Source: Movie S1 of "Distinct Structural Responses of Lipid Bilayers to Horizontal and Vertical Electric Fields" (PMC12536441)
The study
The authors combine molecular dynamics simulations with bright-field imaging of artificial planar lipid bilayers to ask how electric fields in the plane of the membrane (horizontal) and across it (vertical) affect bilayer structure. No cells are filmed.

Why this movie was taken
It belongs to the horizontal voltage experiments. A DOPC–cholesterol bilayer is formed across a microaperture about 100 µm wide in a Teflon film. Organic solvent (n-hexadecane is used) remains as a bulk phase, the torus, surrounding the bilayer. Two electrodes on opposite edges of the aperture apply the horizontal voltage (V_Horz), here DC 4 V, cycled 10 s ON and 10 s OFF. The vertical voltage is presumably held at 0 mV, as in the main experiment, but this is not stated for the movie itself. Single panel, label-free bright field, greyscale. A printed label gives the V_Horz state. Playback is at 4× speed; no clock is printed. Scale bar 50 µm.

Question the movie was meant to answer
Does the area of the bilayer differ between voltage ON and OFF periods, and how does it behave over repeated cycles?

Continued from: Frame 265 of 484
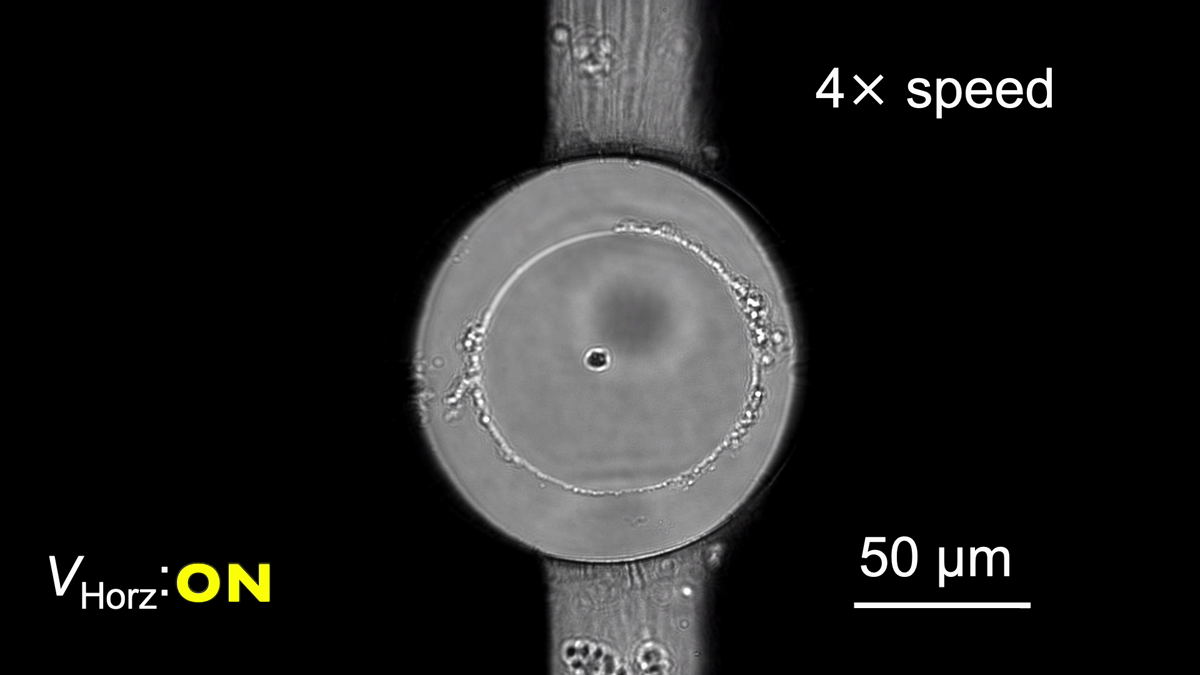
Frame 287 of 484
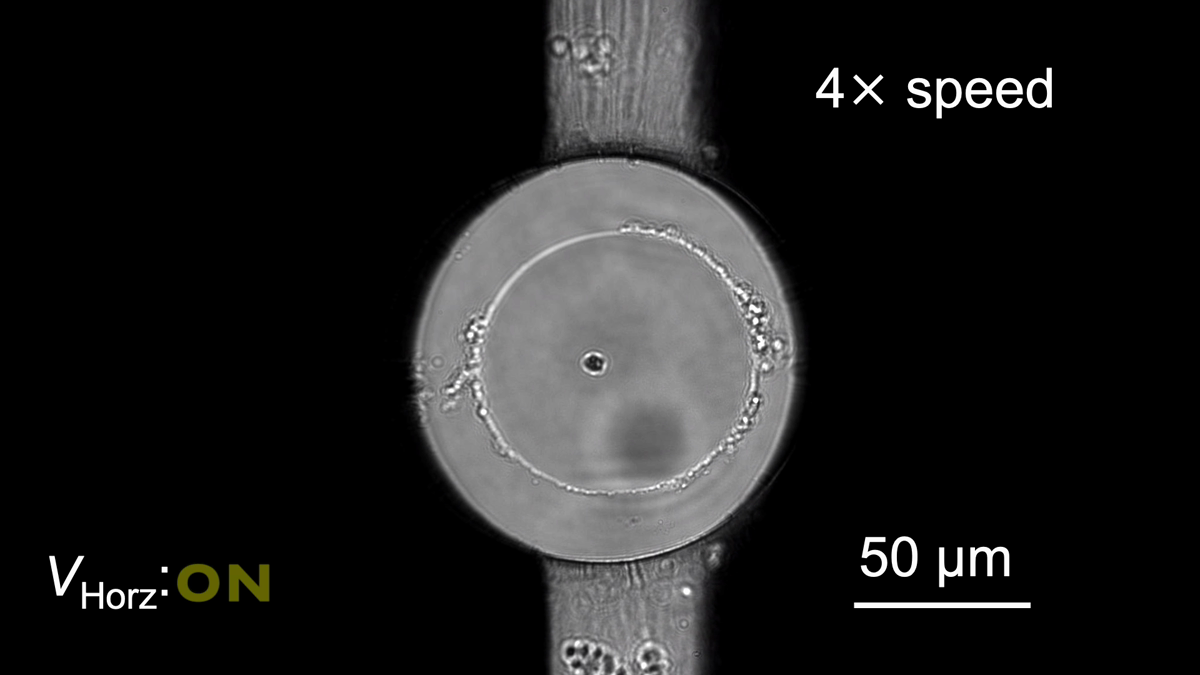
The bilayer holds its sideways position to the end of the second ON period, while its area still creeps down. Over about 3 s, the edges stay within about 0.2 µm, yet the loss grows by roughly another 0.5%, at the limit of what the passing shadow allows. Unzipping has therefore slowed strongly rather than stopped, as in the late part of the first ON period.

Beads keep turning clockwise by roughly 1.5–2.5 µm, up the side with the branched cluster and down the opposite side, at a fairly even pace. Because viscosity would stop unforced motion almost at once, something is still driving flow in the torus or adjoining bath, probably the field. The lens moves about 2 µm, toward one clear strip and back toward the cluster side, without the bilayer following, so it does not report movement of the whole membrane.

An out-of-focus body travels toward the same strip at roughly 10 µm/s, outpacing the lens and leaving the bilayer undented, as expected of bath material. If the opaque areas are the electrodes, it is crossing the field rather than following it, so simple electrophoresis is unlikely. The fading label marks the coming switch, which will test re-zipping again.

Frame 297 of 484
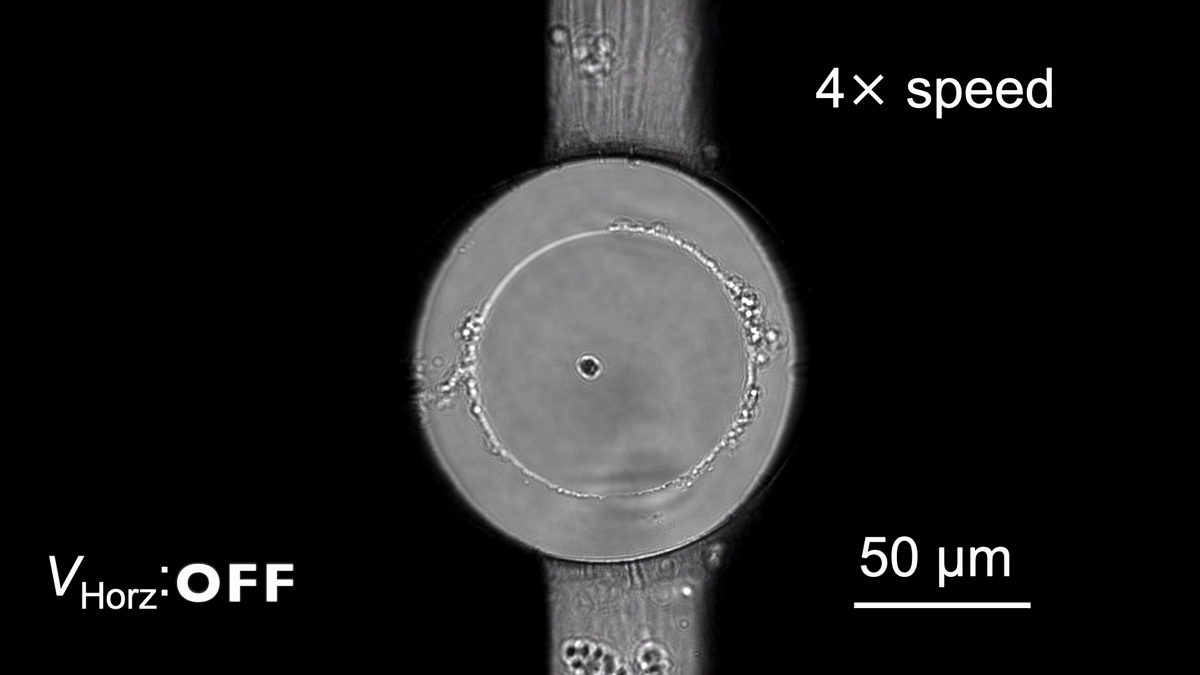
The bilayer repeats its OFF response, re-zipping and sliding back toward the presumed electrode beside the branched cluster. Over about 1.3 s it regains about 2.3% of its area, all that it had lost beyond the starting value: the edges facing the clear strips advance by about 0.6 and 1.1 µm, on top of a translation of about 1.3 µm that carries the cluster edge out by 1.4 µm and the opposite edge in by 1.1 µm. The lens follows. Area starts to rise at once, by about 1% in the first quarter second, and leads the sideways return. A fast step followed by a slower approach fits two processes, perhaps quick re-zipping close to the edge and then hexadecane flowing around the torus.

Beads on the top arc slide about 3 µm counterclockwise and those on the far side about 1.5 µm, while those on the arc near the cluster slip 1–2 µm clockwise, so material again moves toward the cluster side along both arcs. Because this has now followed both switches to OFF, the field is a likelier cause than chance bath flow. My guess is that the field pushes the torus out of its resting shape and capillary pressure returns the hexadecane, dragging edge and beads with it.

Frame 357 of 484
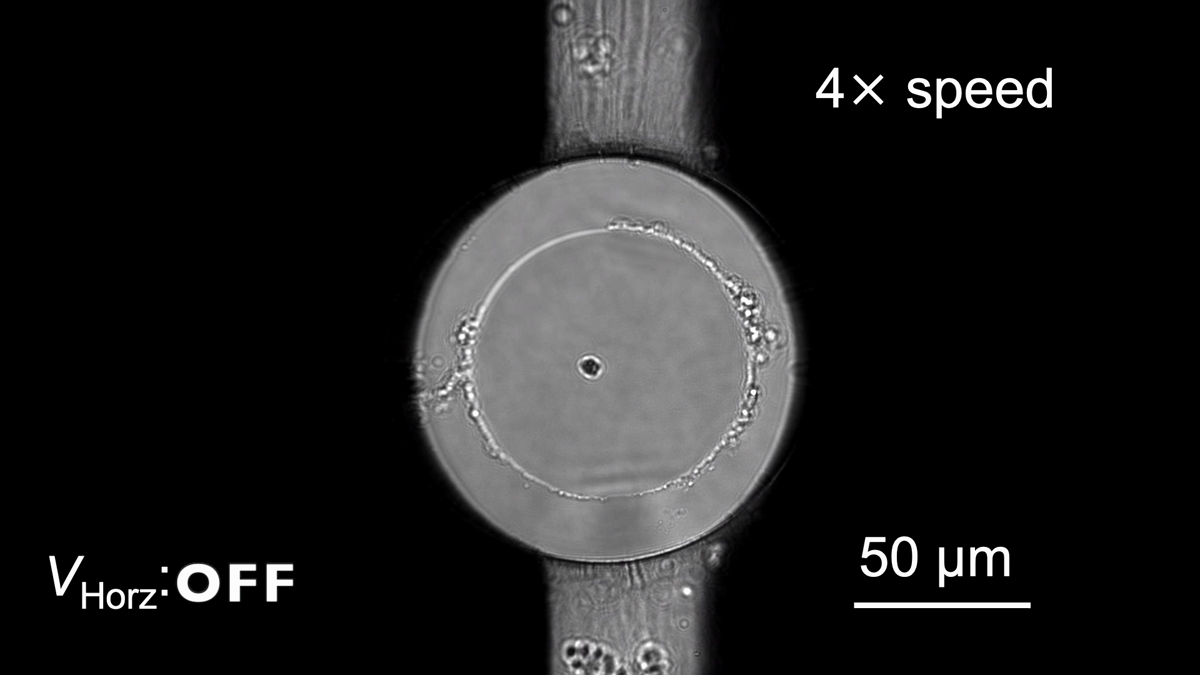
The bilayer regains about 2% more area over roughly 8 s of the second OFF period, repeating the slow phase of recovery. The edge at the branched cluster advances about 0.9 µm into the torus and the edges facing the clear strips about 0.4 µm, mostly in the first half, while the opposite edge draws in by only 0.2 µm. This fits monolayers re-zipping as hexadecane retreats, now following a fast first phase that combined growth with translation. The bilayer ends about 2% larger than at the start of the movie and about 1% larger than at the previous rest. The area change under voltage is therefore reversible, on top of a slow net growth that suggests gradual loss or redistribution of torus solvent.

Beads on the top arc and far side slide about 1–1.5 µm counterclockwise, then return clockwise by as much, while those at the cluster creep about 1 µm counterclockwise. The branch tip now comes up against material at the aperture rim and may touch it.

An out-of-focus body passes the cluster at about 20 µm/s in the opposite direction to these beads. That weakens my earlier suggestion that bath flow drives the OFF-period sliding and favours relaxation within the torus, although flow right at the membrane could differ.

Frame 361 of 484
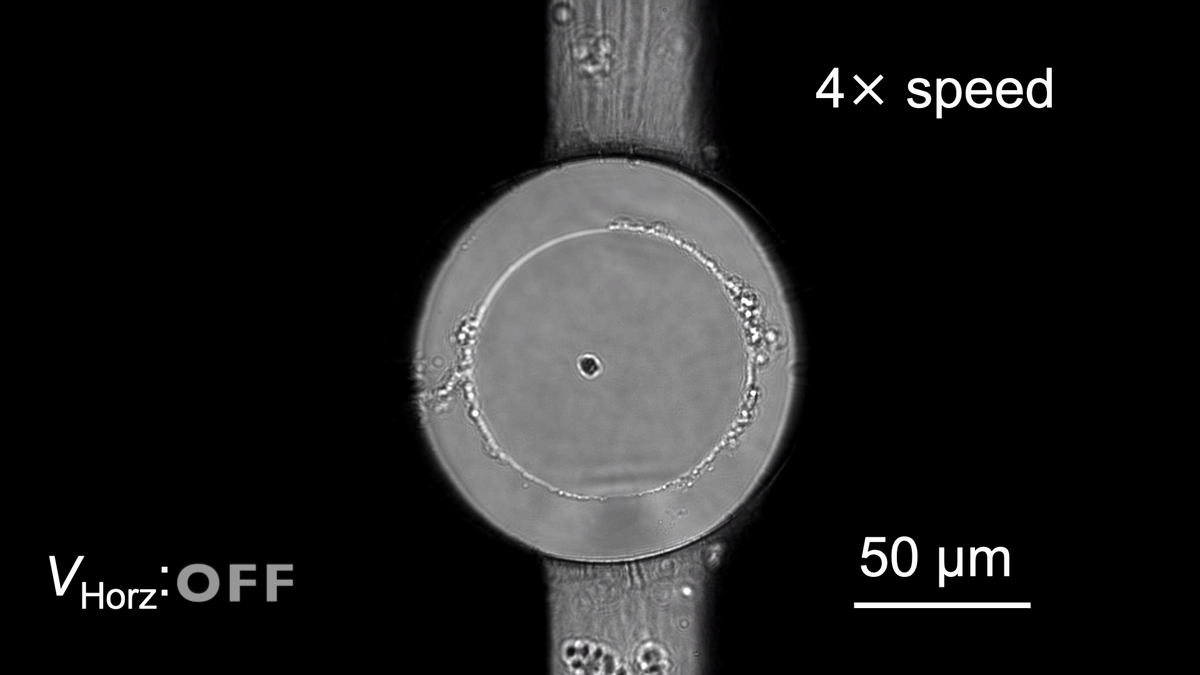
The bilayer holds the area it has recovered as the second OFF period ends, so the tensions at its edge look balanced again at the resting outline. Over roughly half a second, the edge at the branched cluster, the beads on the opposite side and the arcs facing the clear strips all stay put, and the trapped lens moves by no more than the measurement limit. This agrees with the earlier levelling off of re-zipping, but the interval is too short to exclude slow hexadecane drainage or bead creep of a few tenths of a micrometre per second.

A faint darkening passes over the bilayer and mostly clears without moving its edge, as expected of bath material rather than a thickness change. The fading OFF label marks the approaching third ON period. The bilayer shows no response yet, which makes this a useful resting reference for testing whether the inward retreat and clockwise circulation return.

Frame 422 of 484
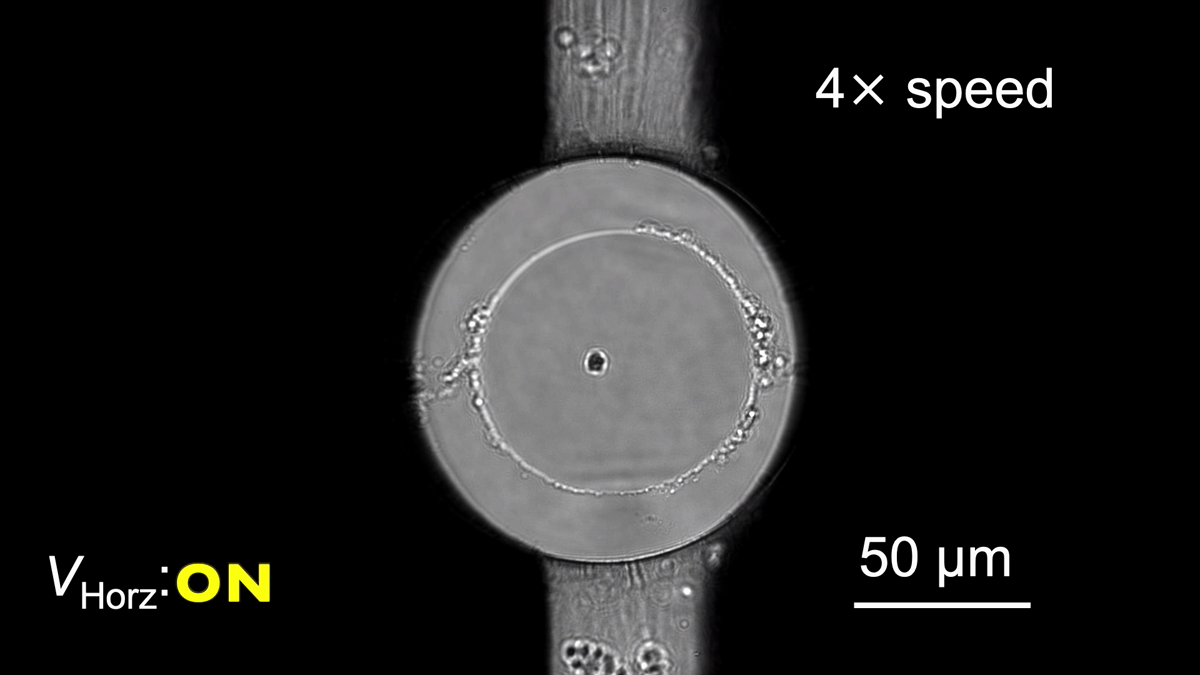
The bilayer repeats its ON response for a third time, shifting away from the branched cluster and losing about 3% of its area. Measured against the resting outline, the edge at the cluster draws in about 2 µm, more than half of it in the first second or so, then more slowly. The opposite edge advances by about 1.6 µm and the lens follows by about 2 µm. The edges facing the clear strips retreat by about 0.9 and 1.4 µm, which the shift cannot explain; monolayers are parting as hexadecane enters the torus. More than a third of the loss comes within a few tenths of a second, and area is still creeping down at the end.

Beads turn clockwise again, by about 7.5 µm on the top arc, 5 µm on the far side and 3 µm at the cluster, where they first slip back about half a micrometre. After the first second the pace is similar all around, about 0.4 µm/s, roughly half that of the first ON period, so the circulation weakens from cycle to cycle while the area loss does not. That separates the two effects: area change need not be driven by the swirl. The repeat makes field control more convincing than drift, but cannot tell direct action on the bilayer from flow driven in the torus or bath.

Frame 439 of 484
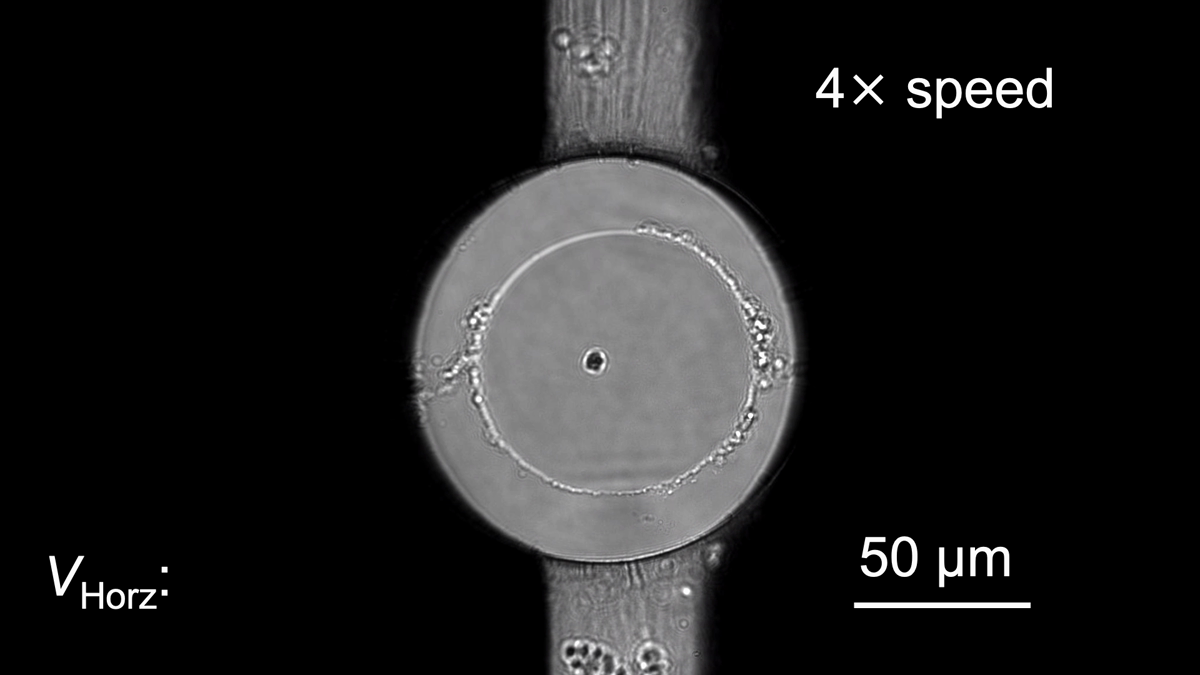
The bilayer holds its displaced position to the end of the third ON period while its area creeps down by another 0.5%, so the edge is close to a tension balance under voltage but has not quite reached it. Over roughly 2 s, the edges at the cluster and facing the clear strips stay within about 0.1 µm and the opposite edge draws in by about 0.2 µm. Unzipping thus continues slowly, at about 0.2% per second, as at the end of the earlier ON periods, while the sideways shift has levelled off.

Circulation has slowed but keeps its direction: beads at the cluster and on the arc facing one clear strip move about 0.8 µm clockwise, those on the far side 0.6 µm, and those on the top arc only about 0.2 µm. Whatever drives the torus flow has weakened or is now partly balanced, perhaps by capillary pressure from the displaced solvent.

The label has now gone blank around the switch. The lens may have edged a few tenths of a micrometre toward the cluster side, the direction of earlier OFF responses, but it wanders by that much anyway. Re-zipping is not yet visible.

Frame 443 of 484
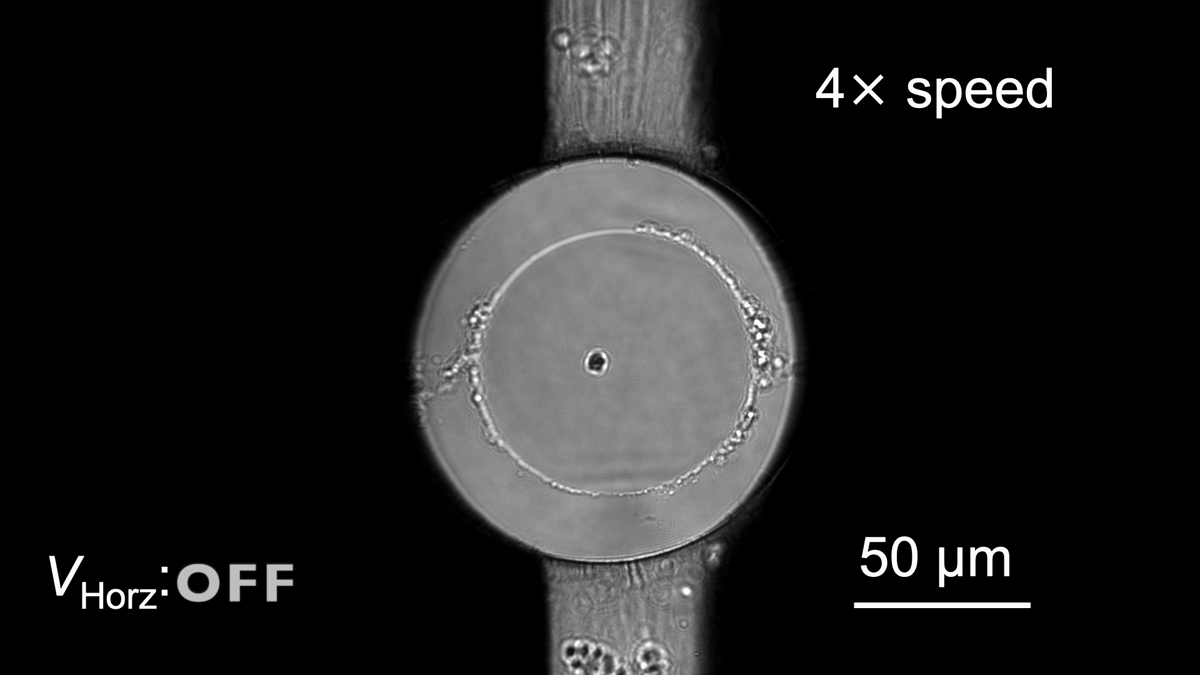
The bilayer keeps its ON-period outline for about 0.4 s after the OFF label starts to appear, then begins to re-zip at the end of this half second. Up to that point its area and its edges facing the clear strips do not move measurably. In the last step its area rises by about 0.8% at once: the edges facing both clear strips move out by about 0.3 µm and the cluster edge by about 0.1 µm, while the sideways return has hardly begun. The top beads start to slide counterclockwise and those at the cluster clockwise, each by 0.3–0.4 µm, toward the cluster side as in earlier OFF responses. The lens moves no more than its usual wander.

The delay probably belongs to the label rather than to the membrane, since the onset is abrupt when it comes and the label fade does not fix the switching moment. As in the earlier switches, growth leads and translation follows, so the first part of the recovery does not need hexadecane to travel around the whole torus. A step this quick could be local re-zipping close to the edge or a small elastic change; the movie cannot separate them. Shading over the torus in these frames leaves the edge undented.

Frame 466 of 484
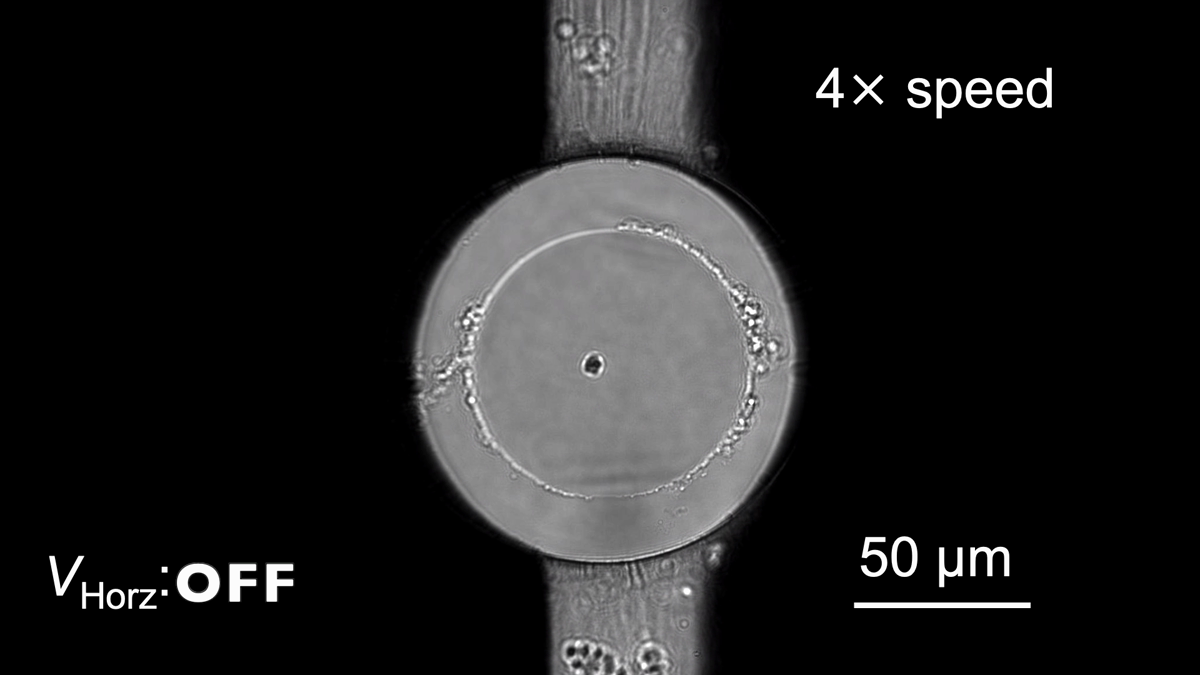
The bilayer now makes most of its third OFF response, regaining about 2.6% of its area while it slides back toward the presumed electrode beside the branched cluster. Over roughly 3 s, the edge at the cluster advances about 1.8 µm into the torus, faster in the first half, while the opposite edge follows inward by about 1.2 µm and the lens by about 1 µm. The edges facing the clear strips also move out, by about 0.6 and 1.1 µm, so this is growth as well as translation: monolayers re-zip as hexadecane leaves the edge. The area passes its starting value again, as in the earlier OFF periods.

Beads on the top arc and far side slide about 3–5 µm counterclockwise, while those at the cluster hardly move along the edge, as before. Three such returns make unrelated drift unlikely. After the quick first step, the sideways return decays with a time constant of about 1 s, much the same in every cycle, which fits hexadecane redistributing viscously through the torus. The branch now lies against material at the aperture rim, yet the bilayer returns at the same pace as before, so any tether there has little effect on the recovery.

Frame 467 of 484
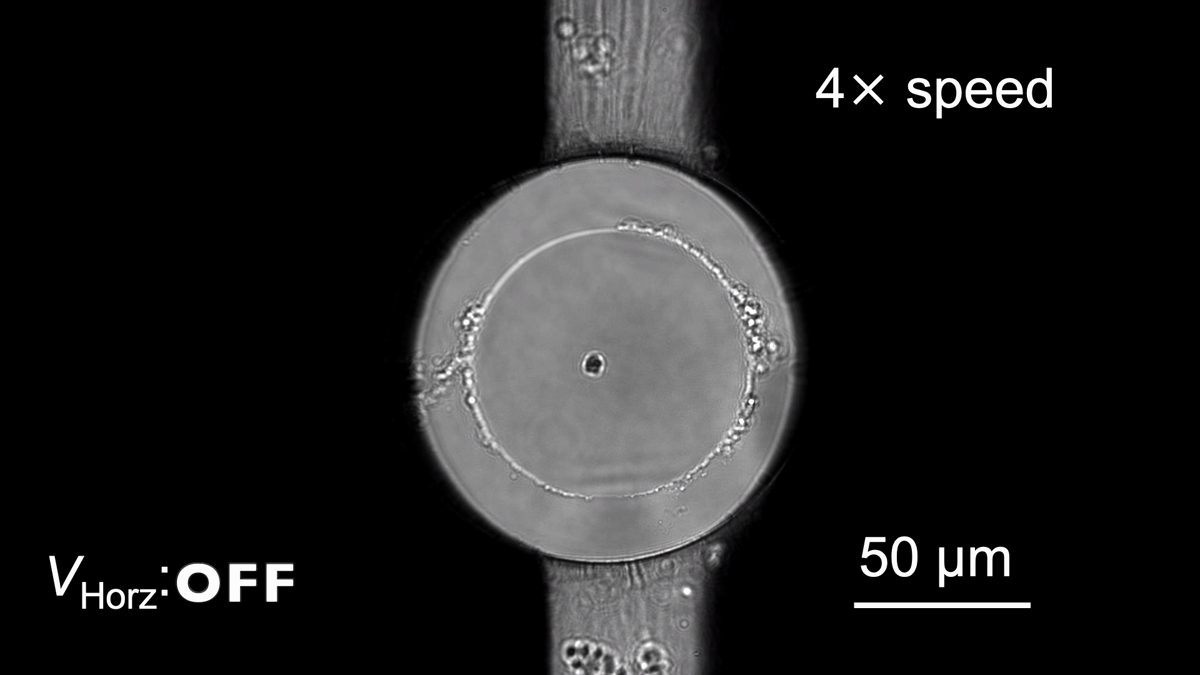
The bilayer does not visibly change over this single frame step, about 0.15 s of real time in the OFF period. Its edge at the branched cluster, the opposite edge, the beads and the trapped lens all keep their places within the measurement limit. At the average pace of the preceding return, the edge would advance only about 0.1 µm in this time. The stillness therefore cannot show whether re-zipping has finished or hexadecane is still redistributing slowly through the torus.

A faint, diffuse darkening appears over part of the bilayer and over patches of the torus beyond its edge. Neither the edge nor the beads respond, and the shading extends across both the thin membrane and the thick solvent, so it is probably out-of-focus bath material or uneven illumination rather than a change in membrane thickness.

